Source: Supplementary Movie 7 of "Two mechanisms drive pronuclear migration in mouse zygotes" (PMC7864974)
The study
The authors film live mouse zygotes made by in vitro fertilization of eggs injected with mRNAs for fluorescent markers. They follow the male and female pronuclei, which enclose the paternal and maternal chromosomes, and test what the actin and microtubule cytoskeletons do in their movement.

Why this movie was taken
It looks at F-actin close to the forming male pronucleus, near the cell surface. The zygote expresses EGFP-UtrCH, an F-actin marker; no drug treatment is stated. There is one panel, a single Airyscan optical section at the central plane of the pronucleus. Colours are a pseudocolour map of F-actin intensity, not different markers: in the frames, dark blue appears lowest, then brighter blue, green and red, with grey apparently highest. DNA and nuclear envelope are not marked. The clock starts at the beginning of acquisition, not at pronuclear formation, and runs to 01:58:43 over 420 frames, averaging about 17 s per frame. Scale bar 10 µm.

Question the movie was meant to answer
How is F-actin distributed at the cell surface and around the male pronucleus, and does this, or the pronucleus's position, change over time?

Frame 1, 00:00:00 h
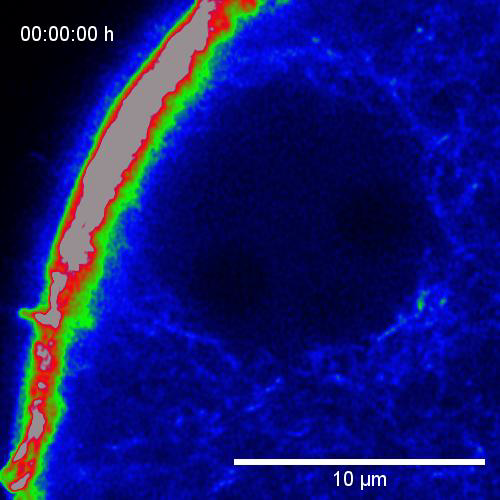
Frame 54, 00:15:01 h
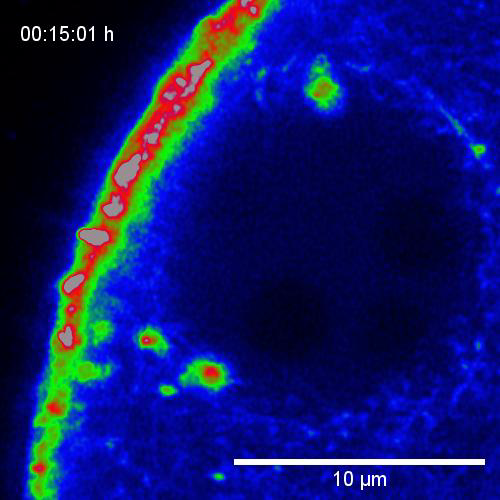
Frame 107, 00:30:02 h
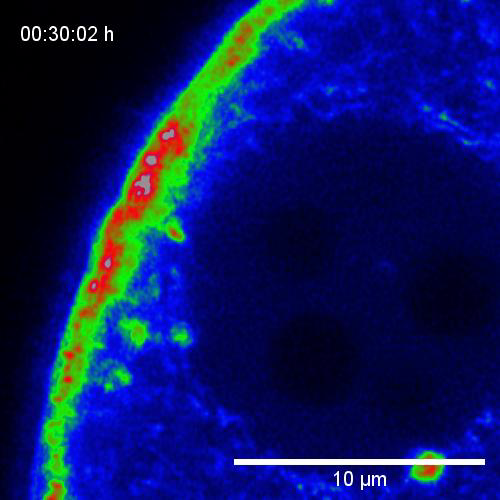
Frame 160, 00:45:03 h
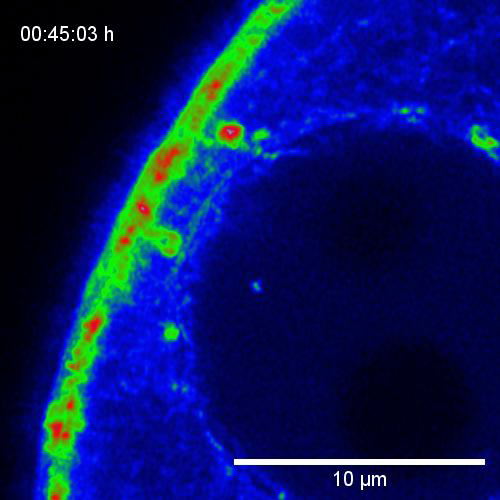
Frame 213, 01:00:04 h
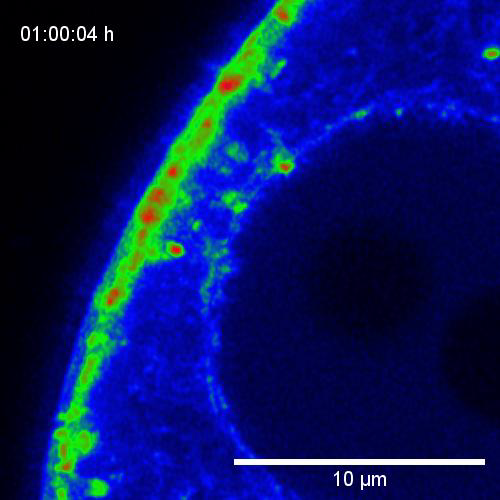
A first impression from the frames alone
The cap margin produces a large hollow actin body soon before the cap fragments. Seen: the cortex thickens inward at about 3 minutes, a two-lobed body separates by about 6, and one lobe becomes a hollow, dense-rimmed sphere about 1.5 µm wide that moves deeper. Another dense body appears at the opposite cap margin at 9–13 minutes. Both arise at the cap edges as the cap loses its continuous dense layer. Inference: shrinkage of the cone may internalize excess membrane by an actin-coated, macropinocytosis-like process preferentially at its margin. The background does not mention this, and no membrane marker shows it.

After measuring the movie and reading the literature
Actin bodies detach inward near the cap's edge
In one mouse zygote, an actin-rich body about 1.5 µm wide detached from the edge of the shrinking actin patch over the sperm-derived nucleus and moved into the egg; it looks like a swallowed piece of surface, but no test for membrane or fluid was done.

No movie here can test whether these bodies hold membrane or outside fluid. The only membrane movie I opened is too slow and noisy, and each F-actin movie is a single plane. Uptake is therefore inference.

What is seen: in one zygote, as the thick actin cap over the male pronucleus shrinks, its lower edge swells inward at about 3 minutes. A lobed body is drawn out, thins to a neck and is free in this plane by about 6 minutes. Its main lobe, about 1.5 µm across, moves from 2 to nearly 6 µm deep, brightens to saturation, then fades and shrinks by about 13 minutes. A second body grows from a stalk near the top of the field, too close to the border to place against the cap margin.

Several results go against the first reader. Grey is the highest intensity, so the ball at frame 36 is solid. Its centre is dimmer than its rim in only 5 of 31 measured frames. Large bodies also appear at the lower cortex at 47 and 115 minutes, after the cap has gone.

Other movies give partial support. In Movie 8, another zygote, compact bodies form at both visible cap edges, but they stay beside the cortex and one stays attached in the frames viewed. In the nocodazole panel of Movie 13, under a peripheral female pronucleus, one body is a ring with a dim centre in 11 of 12 usable frames over about 7.6 minutes, but these bodies lie beneath the cap, not just at its edge. Edge position thus rests on three clear events in two zygotes, with two late events and the nocodazole egg against it as a rule.

Actin-coated uptake of surface membrane fits neck, apparent fission, inward travel and transient actin best, at about even odds. Solid patches nucleated by Spire and Formin-2 are the main rival: Spire2 forms a contracting ring at the cone base in Movie 6, and body 1 is mostly solid. A fold still joined to the surface out of plane is also possible. That cone shrinkage causes the bodies is untested.

The source paper shows body 1 in Fig. 4f and similar bodies in Figs 5a and 6h, calling the signals F-actin patches. Supplementary Fig. 4h was not available. Three related mouse papers, read in passages, did not describe them. What is left as new is the detachment sequence and the ring form: a new setting for a familiar kind of process, if dextran or a membrane dye confirms it.

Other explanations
(1) Solid actin patches nucleated locally by Spire/Formin-2, close to the authors' reading (about 25%). For: contracting Spire2 ring at the cone base (Movie 6; text); body 1 mostly solid. Against: sharp outline, lobes, neck, a persistent ring in Movie 13.
(2) Folds or blebs cut by the plane and still continuous with the surface (about 15%). For: one plane, stalk, outward spike at the same site (frames 10–12, 23–30), attached lower body in Movie 8. Against: body 1 travels to ~6 µm depth.
(3) Actin assembling on existing organelles such as Rab11a vesicles (about 8%). For: later small bodies near the pronucleus; large transient Rab11a vesicles in Movie 5. Against: body 1 grows out of the cortex.
(4) Artefact (about 2%): saturation explains the false hollowness at frame 36, not the body, which persists over about 30 frames. UtrCH (and Spire2 in Movies 8 and 13) expression enlarging such bodies is not excluded.

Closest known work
Nearest opened: PMC7864974 (source). Same: the same bodies are visible in its figures and called F-actin patches. Left as new: the frame-by-frame detachment with neck and inward path of body 1, the ring form in Movie 13, and edge position in 2 zygotes. PMC8404465 (opened, passages only): UtrCH imaging of mouse cones and caps, n = 31; keeps genomes apart; no internalized bodies in those passages. PMC2746308 (opened, passages): cone as abortive polar body; regression mentioned as data not shown; no uptake found. PMC3179692 (opened, passages): cap protrusion and shoulder furrows in mouse eggs; no vesicles found. PMC8590015, PMC7616836, PMC4985162 (abstracts only): actin in macropinocytosis or compensatory endocytosis in other cells.

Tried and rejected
Hollow at frame 36: rejected. Frame 31, and frame 24 by profile, are not hollow: flat. Automatic body counts as evidence of margin preference: rejected, cap cortex contaminates frames 1–30. Body 1 track ambiguous after frame 45, lost at 50. Ring search in Movie 13 locked on to other structures at frames 24, 27, 29; excluded. Movie 1 membrane: 15-min steps and noise, cannot show micron vesicles. Movie 5 Rab11a: vesicles flash, no edge budding seen. Movie 6 Spire2: a bright spot persists from about 9 min inside the cell, origin outside crop and no actin channel; not used.

